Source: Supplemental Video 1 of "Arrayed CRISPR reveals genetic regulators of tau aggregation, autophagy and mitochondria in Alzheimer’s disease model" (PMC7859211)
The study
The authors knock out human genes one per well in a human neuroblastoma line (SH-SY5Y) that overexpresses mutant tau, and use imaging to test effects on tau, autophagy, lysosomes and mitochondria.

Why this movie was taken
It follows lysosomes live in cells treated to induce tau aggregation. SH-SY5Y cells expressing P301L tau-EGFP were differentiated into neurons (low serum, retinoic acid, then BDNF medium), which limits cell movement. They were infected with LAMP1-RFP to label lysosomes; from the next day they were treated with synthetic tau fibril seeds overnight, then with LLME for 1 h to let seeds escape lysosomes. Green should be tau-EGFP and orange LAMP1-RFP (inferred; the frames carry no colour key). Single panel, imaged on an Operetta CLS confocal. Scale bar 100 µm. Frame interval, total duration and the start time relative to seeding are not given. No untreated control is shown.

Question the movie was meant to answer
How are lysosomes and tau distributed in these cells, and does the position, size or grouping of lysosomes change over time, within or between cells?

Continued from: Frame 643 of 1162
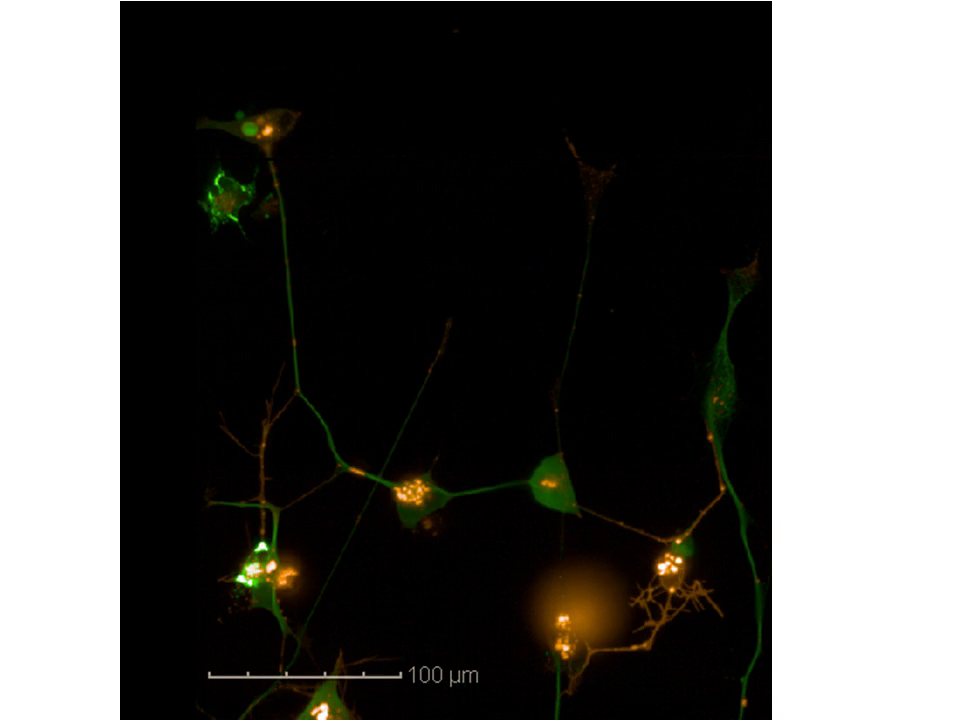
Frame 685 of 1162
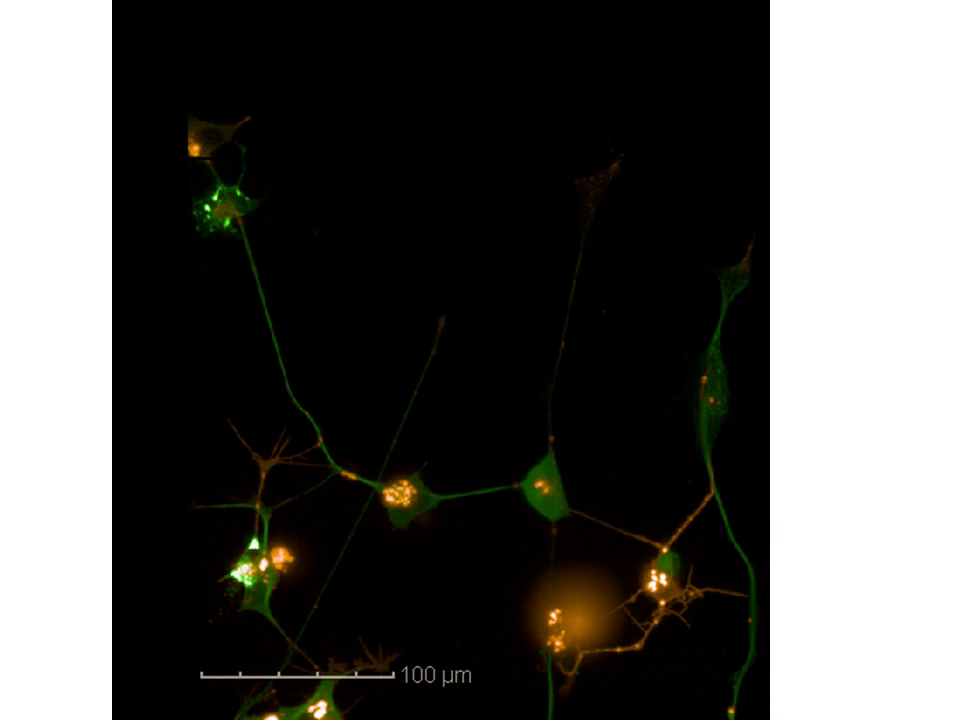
The central cell's long neurite is changing partners under tension while its lysosomes stay put. It parts from the top soma, which moves about 30 µm away with its lysosomes, and now ends at the neighbouring cell with bright peripheral tau, probably adhering there. That cell's tau arcs now appear as discrete clumps around a faint LAMP1 centre, so rearrangement with cell shape remains likelier than new aggregation.

The intense-tau cell's upper process shortens by about 30 µm into a hub of thin branches. Its contact with the long neurite lies about 30 µm nearer the central soma and the kink has eased, so the junction probably slid or re-formed rather than staying fixed. The elongated LAMP1 body there has barely moved, which favours a stalled or docked cluster over continuing inward transport.

The intense tau stays beside its lysosomes, with no clear transfer. The right-hand cell's tangle sends one branch up to the tau-filled neurite, again exploring.

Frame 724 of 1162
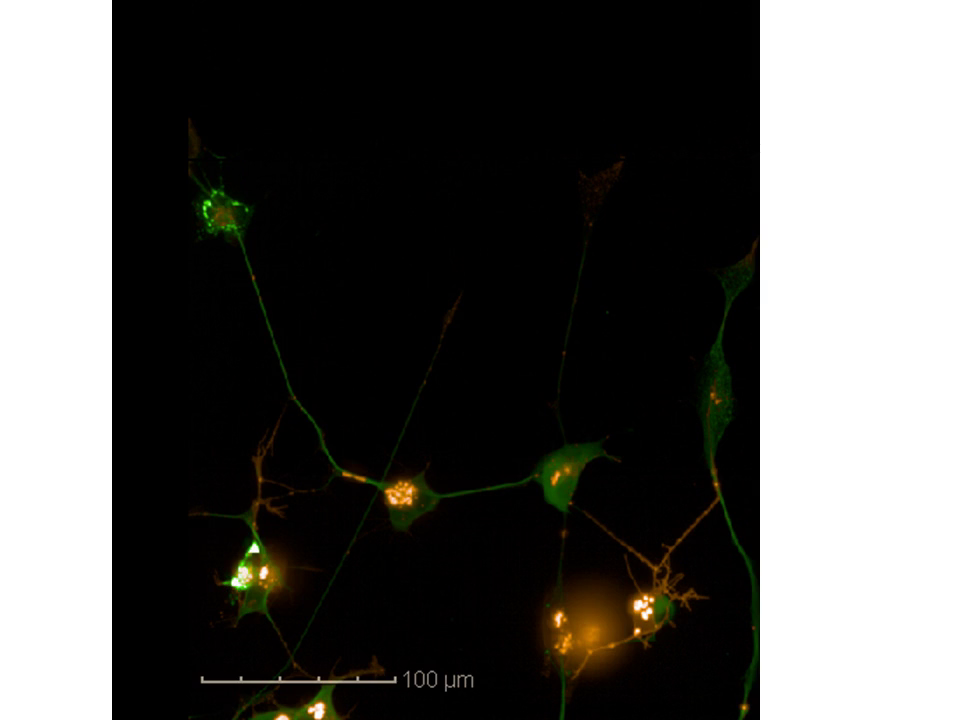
The right-hand cell is moving along its own arbor and taking its lysosomes with it. Its soma shifts about 13 µm toward the lower process, leaving its two long upper contacts joined at a stretched, spiky fork. The lysosome cluster stays compact while the rounded tau-filled body swings from above it to beside it, so either the cell turns as it moves or an attached tau-filled cell rolls round it. It also withdraws the branch that had reached toward the tau-filled neurite, and the lower process shortens, consistent with pulling.

The spindle-shaped cell shifts about 11 µm and spreads a new lobe, its lysosomes following and its link to the central cell holding. The thin neurite passing the central cell regrows about 15 µm with a broader growth cone.

The central cell's somatic cluster stays put while its LAMP1 body in the neurite lengthens from about 8 to 13 µm, probably by added or spreading lysosomes. The intense-tau cell re-forms its contact about 25 µm farther out. Its clumps persist without visible transfer, while the neighbouring cell's tau regroups into a finer peripheral ring.

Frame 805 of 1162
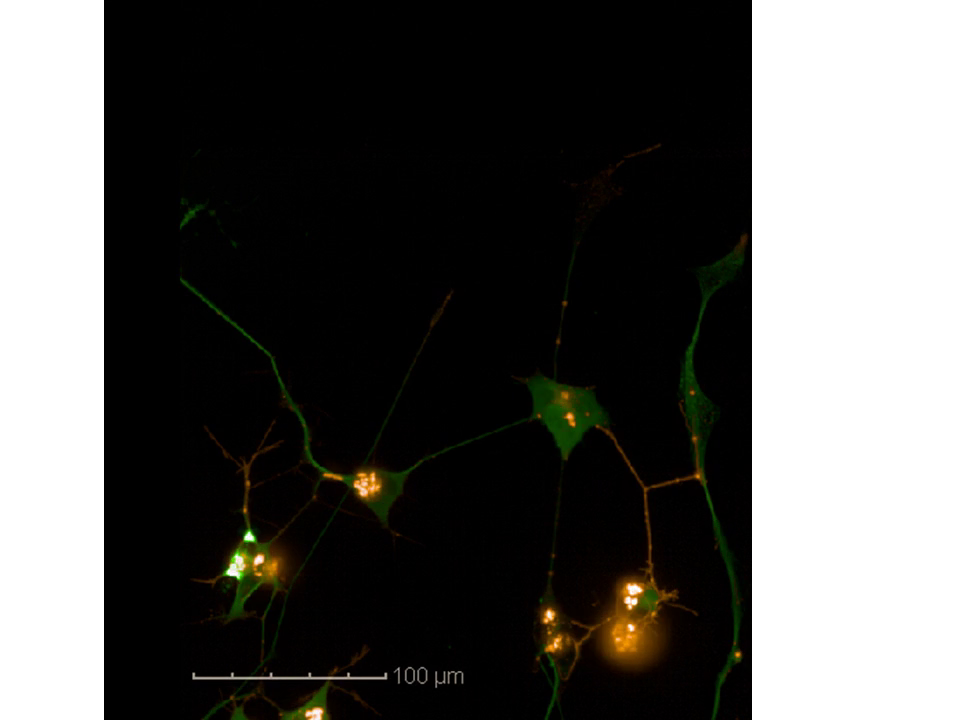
The network is rearranging under tension, and its somata carry their lysosomes with them. The spindle-shaped cell moves about 30 µm away from the right-hand cell into an angular shape, its lysosomes following, while its link to the central cell lengthens and thins without breaking. The right-hand cell's two upper contacts then join into one roughly 45 µm stalk, the fork moving to a wide-angled junction late, between two stills. Tension or adhesive zippering probably does this, and the cell's spiky arbor shrinks to a tuft.

The reeled-in cell shifts by roughly 25 µm, more of it late, and comes to lie against the right-hand soma. Their lysosome clusters now adjoin, but this is cell displacement, with no visible exchange.

The central cell's cluster shifts about 13 µm toward its neurite base, nearing the LAMP1 body, so the soma advances rather than that body returning. The tau-ringed neighbour leaves view late, its neurite swinging along, and tau-filled fragments with thin tails stay where it stood; these may be torn-off membrane or processes. The intense-tau cell loses its far contact, yet its clumps stay beside its lysosomes.

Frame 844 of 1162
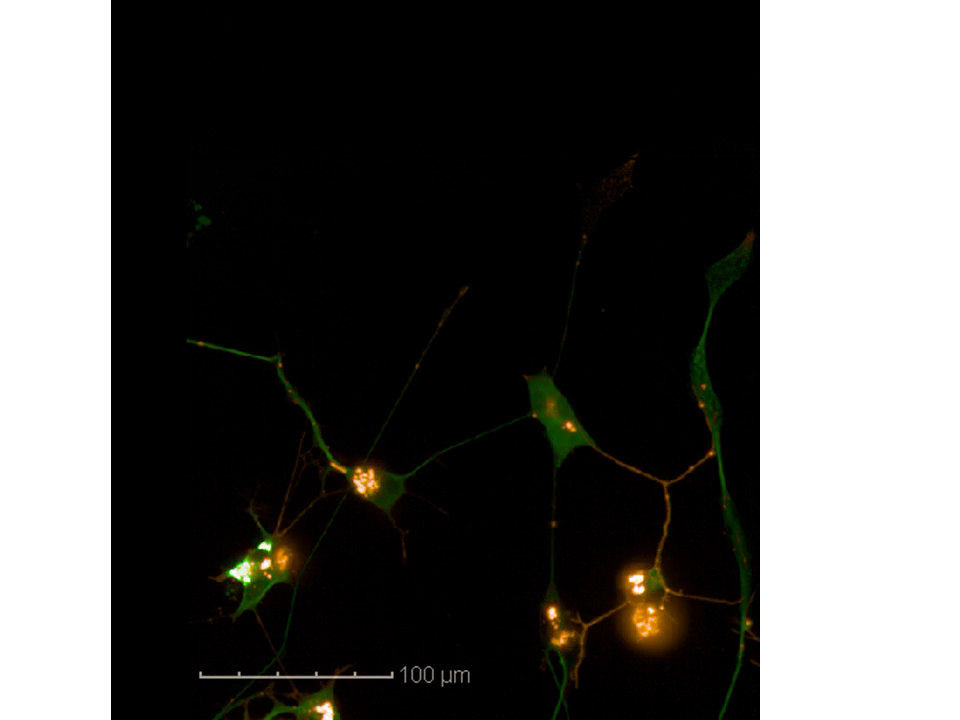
The right-hand cell turns its exploration into a new contact while tension rebalances its older ones. A short side process lengthens by about 20 µm to reach the tau-filled neurite, and the cell's spiky tuft disappears. Its soma and the reeled-in cell move together about 5 to 8 µm toward the stalk; their lysosome clusters remain adjacent but distinct. The fork becomes more evenly angled as its attachment slides or re-forms about 12 µm up the neurite, and the spindle-shaped soma narrows along that line, both suggesting pull.

On the lower soma's long neurite, LAMP1 puncta lie nearer the upper growth cone, which broadens; outward, perhaps kinesin-driven, transport is plausible, though identities are uncertain.

The central cell's distal neurite swings about a fixed kink, probably an adhesion, while its somatic cluster now nearly abuts the neurite's LAMP1 body. The intense-tau cell replaces its upper branched hub with thinner processes, and its clumps regroup beside its lysosomes without visible transfer.

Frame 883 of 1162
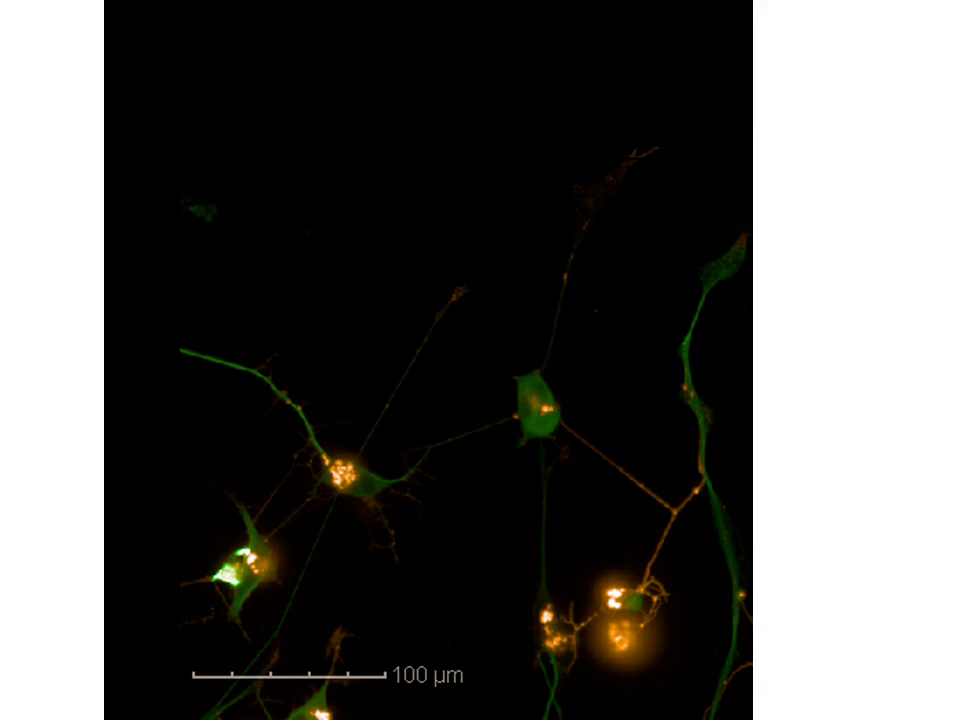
The right-hand cell loses its new contact with the tau-filled neurite and is drawn toward the lower soma, so that contact was temporary. Its side process is replaced by curled, spiky branches, while its soma and the reeled-in cell move together about 11 µm. Their lysosome clusters stay adjacent but distinct, so their grouping still reflects cell displacement.

The spindle-shaped cell rounds into a compact oval, its lysosomes shifting about 13 µm away from the fork with the soma. Its arm stretches by roughly 25 to 30 µm as the fork slides toward the tau-filled neurite, and all three arms straighten, as expected for a tension balance. The long neurite beside it still sends out a thin upper tip and a small side tuft, arguing against general collapse.

The central cell's neurite relaxes its kink, so that adhesion has probably released. Its somatic cluster advances about 10 µm and reaches the neurite's LAMP1 body, now shorter and touching the cluster's edge. The body has barely moved, so the soma is overtaking it: peripheral and somatic lysosomes are brought together mainly by cell movement. The intense-tau cell extends a smooth tau-filled process upward as its clumps draw together beside its lysosomes, without visible transfer.

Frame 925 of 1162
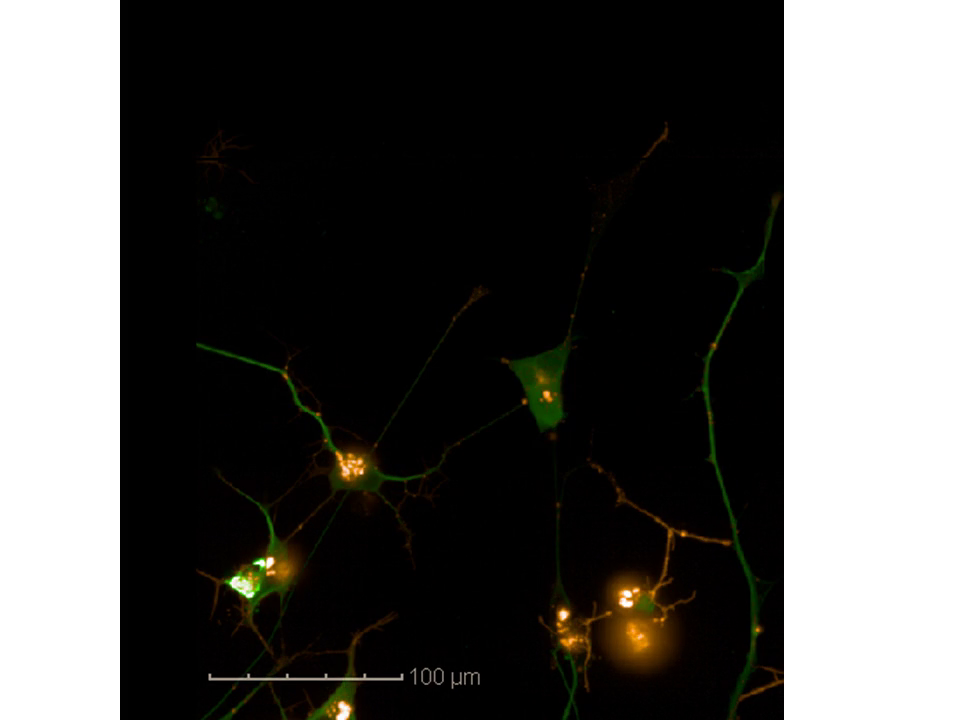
The right-hand cell loses its contact with the spindle-shaped cell, and the tension balance across the fork is released. The freed arm no longer reaches that soma and lies slack and kinked, its tip now at a thin side branch of the lower soma's long neurite, so it may have changed partner. The fork shifts about 15 µm, and the remaining arm's attachment lies about 35 µm lower on the tau-filled neurite, so it slid or re-formed. The spindle-shaped soma re-spreads from an oval to a wedge and moves about 12 µm away with its lysosomes, fitting release of pull. The right-hand and reeled-in somata barely move, so substrate adhesion probably holds them; their lysosome clusters remain distinct.

The central soma advances another 6 µm, and the LAMP1 body at its neurite base becomes continuous with the somatic cluster.

The tau-filled neurite loses its swellings and becomes slimmer and straighter, while its broad tip resolves into thin branches, suggesting redistributed cytoplasm rather than aggregation. The intense-tau cell lengthens its smooth upper process, and its lower process now meets a branch from the cell below. Its clumps stay beside its lysosomes, with no visible transfer.

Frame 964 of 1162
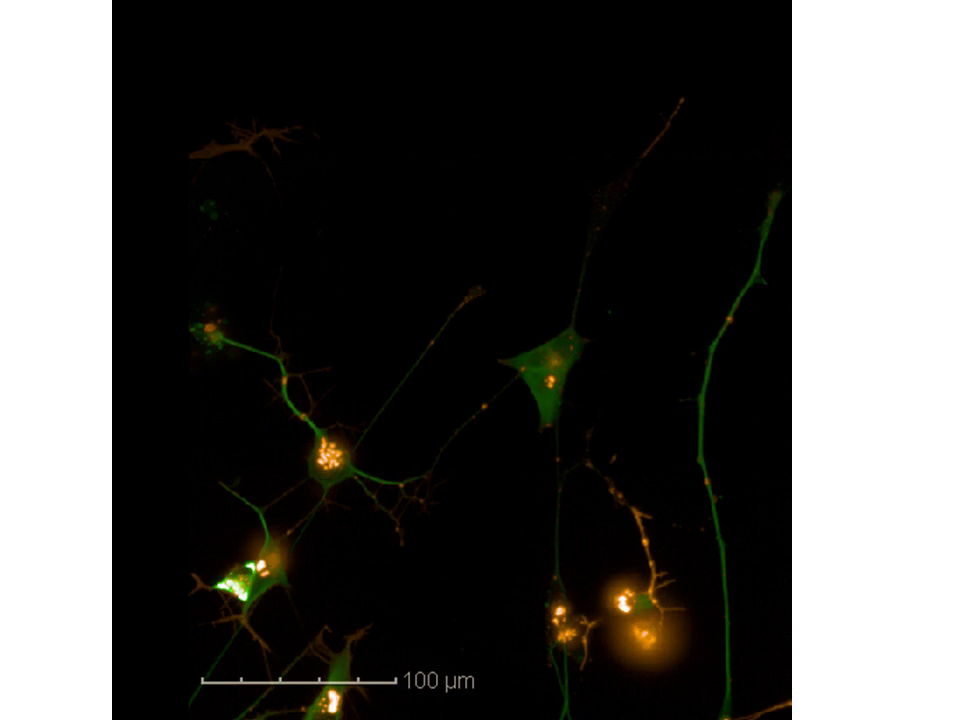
The right-hand cell gives up its last fork contact with the tau-filled neurite, and its fork collapses into one kinked process. That process stays aimed at the side branch of the lower soma's long neurite, which now seems to meet its tip, so the cell may be relinking by this route. The tau-filled neurite straightens further after release. The right-hand and reeled-in somata barely move, their lysosome clusters still distinct.

The central soma moves about 11 µm toward its long neurite, carrying its lysosomes, and what is probably the tau-ringed neighbour returns to view at the far end. Its contact therefore probably survived, and tension draws the two together. The central lysosomes stay a nearly round group of separate puncta, with the former neurite body no longer distinct from them.

The spindle-shaped cell shifts about 13 µm upward with its lysosomes along the lower soma's neurite, whose upper tip also advances. A LAMP1 punctum now sits midway along the spindle-to-central link, perhaps transported. A LAMP1-rich, tau-poor growth cone from an unseen cell spreads into the field above, so outgrowth continues. The intense-tau cell parts from the branch below, its clumps unmoved and without visible transfer.

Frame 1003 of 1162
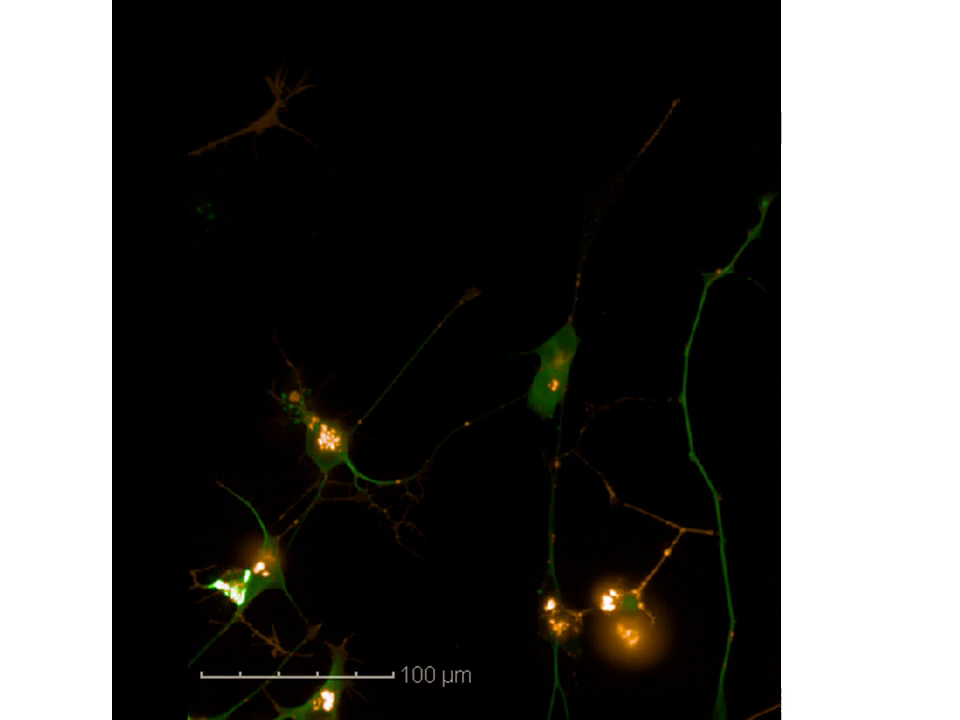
The central cell and its tau-ringed neighbour are being pulled together. The neighbour travels nearly 60 µm along the neurite that joined them, while the central soma advances only about 6 µm, so the less firmly anchored body moves most. This supports the earlier reading of tension on a surviving contact. The neighbour's LAMP1 centre and tau puncta now lie near the central lysosomes, but they arrived by displacement, and tau transfer is not evident.

The right-hand cell rebuilds a fork. One branch almost reaches the tau-filled neurite again, and the other points at the side branch of the lower soma's long neurite across a small gap, so relinking is unfinished. Another twig of that side branch reaches the tau-filled neurite higher up, where the neurite bends, suggesting pull. The lower soma's process now appears to bridge to the right-hand cell, yet their lysosome clusters stay distinct.

The LAMP1 punctum on the spindle-to-central link now sits about 15 µm nearer the central cell, consistent with transport. The intense tau clumps stay beside their lysosomes.

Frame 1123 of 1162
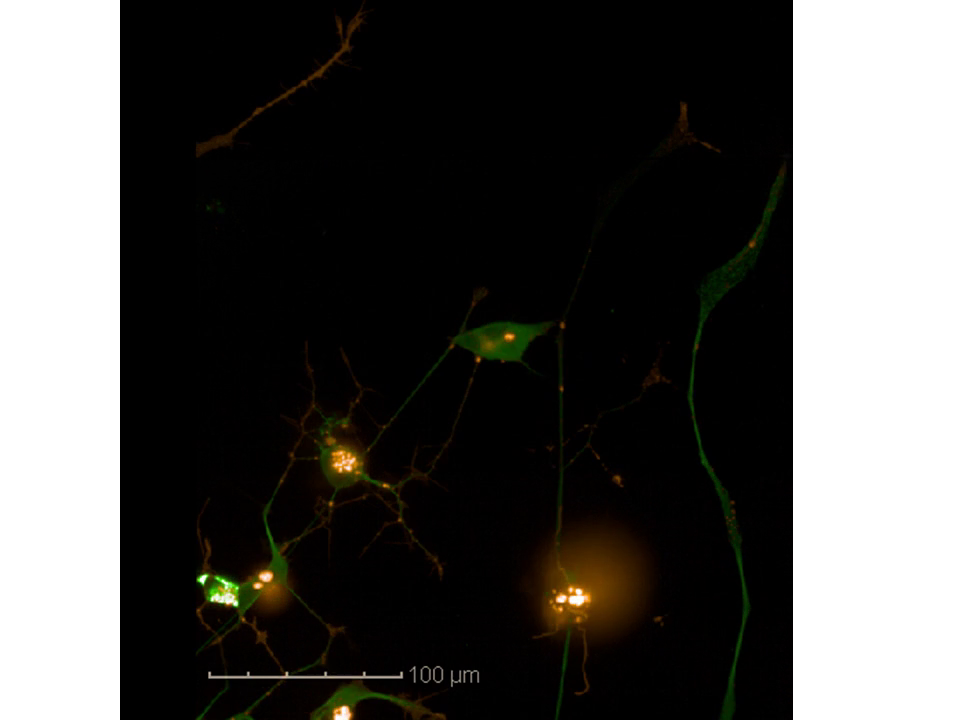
The right-hand cell breaks its links with the tau-filled neurite and is pulled onto the lower soma. Its lysosome cluster moves about 20 µm early on, then stays put. Its branch and the side branch of the lower soma's long neurite bridge briefly before parting, leaving short remnants, so tension probably exceeded adhesion. The two lysosome clusters now abut, but by cell displacement. The reeled-in cell blurs further, probably lifting off the substrate. LAMP1 puncta gather near the old contact on the tau-filled neurite; they could be its own lysosomes or left-behind membrane, so transfer is unproven.

The spindle-shaped cell slides roughly 35 µm sideways with its lysosomes to meet the thin neurite that rises past the central cell, while the lower soma's long neurite stays in place. The LAMP1 punctum on its link to the central cell first moves about 13 µm farther inward, continuing the transport. The central cell grows a dense, spiky LAMP1-labelled arbor, with the tau-ringed neighbour's remains against it; growth cones elsewhere also advance, arguing against general decline.

The intense tau, with the small LAMP1 puncta it has enclosed throughout, moves away from the larger lysosome pair, to about 23 µm. It therefore probably belongs to a separate cell from that pair.

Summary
These neuron-like cells keep most lysosomes in the soma, and smaller numbers travel along or pause in neurites. Neurites explore, adhere and pull, so moving somata carry their lysosomes with them. At frame 1, LAMP1 clusters fill the cell bodies, and tau is mostly smooth except in one intensely clumped cell and some punctate neighbours. From 1 to 205, the right-hand soma climbs to a large LAMP1 body in its neurite and returns with a fuller cluster. Between 85 and 205, a rounded cell is reeled in about 260 µm. From 283 to 484, growth cones gain and lose contacts, and large LAMP1 puncta shift along the lower soma's long neurite. From 565 to 844, long links form, kink and slide under apparent tension, and the reeled-in cell comes against the right-hand soma. Between 883 and 1003, the right-hand cell's fork contacts fail and partly re-form, the central soma overtakes the LAMP1 body in its neurite, and the tau-ringed neighbour is drawn to it. By 1123, the right-hand cell abuts the lower soma, while growth cones elsewhere still advance. Bright tau clumps persist without visible spread. The movie is 29 stills, each held for about 40 frames, so motion between stills is unseen and no rates can be given.

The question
The movie answers this partly. Lysosomes concentrate in somatic clusters, with puncta in neurites; tau fills somata and neurites, with clumps in a few cells (frames 1, 325, 643). Position changes within neurites, probably by transport (325 to 403; a punctum stepping inward from 964). Peripheral lysosomes join somatic clusters in two cells, largely because the soma reaches them: the right-hand cell's bright cluster area roughly doubles from 85 to 243, while the central cell's changes little, and the central cluster meets its neurite body at 883. The central cluster also rounds gradually, from nearly twice as long as wide to almost round by about 763. Grouping between cells changes because somata move together (205, 805, 1123); exchange is not shown. Individual lysosome size is unresolved: the elongated neurite body (643 to 844) could be one enlarged lysosome or several clustered, and defocus and saturation blur others. Without an untreated control, none of this can be attributed to seeds or LLME, and aggregation itself is not demonstrated.

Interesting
First, neurites seem to act as tension cables: the less anchored cell moves most (85 to 205, 964 to 1003), and arms straighten until a contact fails (883 to 925). In other neuronal cultures, straight neurites linking clusters have been read as tension that drags somata together (PMC3222678). Here this could group lysosomes too. Confidence is fairly high for tension, low for its motor. Laser-cutting neurites and inhibiting myosin II or dynein would test it.

Second, the intense tau changes shape around small lysosomes yet stays local (1, 325, 844). Its bright area shows no net growth, about 125 µm² at first, 60 to 80 midway and 105 at the end, though the display saturates. It probably belongs to a separate cell from the larger lysosome pair beside it (1123). It could be aggregate, bundled microtubules or tau-filled membrane compartments. Confidence is high for persistence, low for identity. FRAP, amyloid dye and a membrane marker would distinguish these.

Third, growth cones show broad LAMP1 but little tau (1, 325, 1123). LAMP1 may reach the plasma membrane through overexpression or lysosome exocytosis, perhaps supplying membrane for spreading. Confidence is moderate for surface LAMP1, low for function. Surface staining of unpermeabilised cells, endogenous tagging and blocking exocytosis, with and without LLME, would test this.

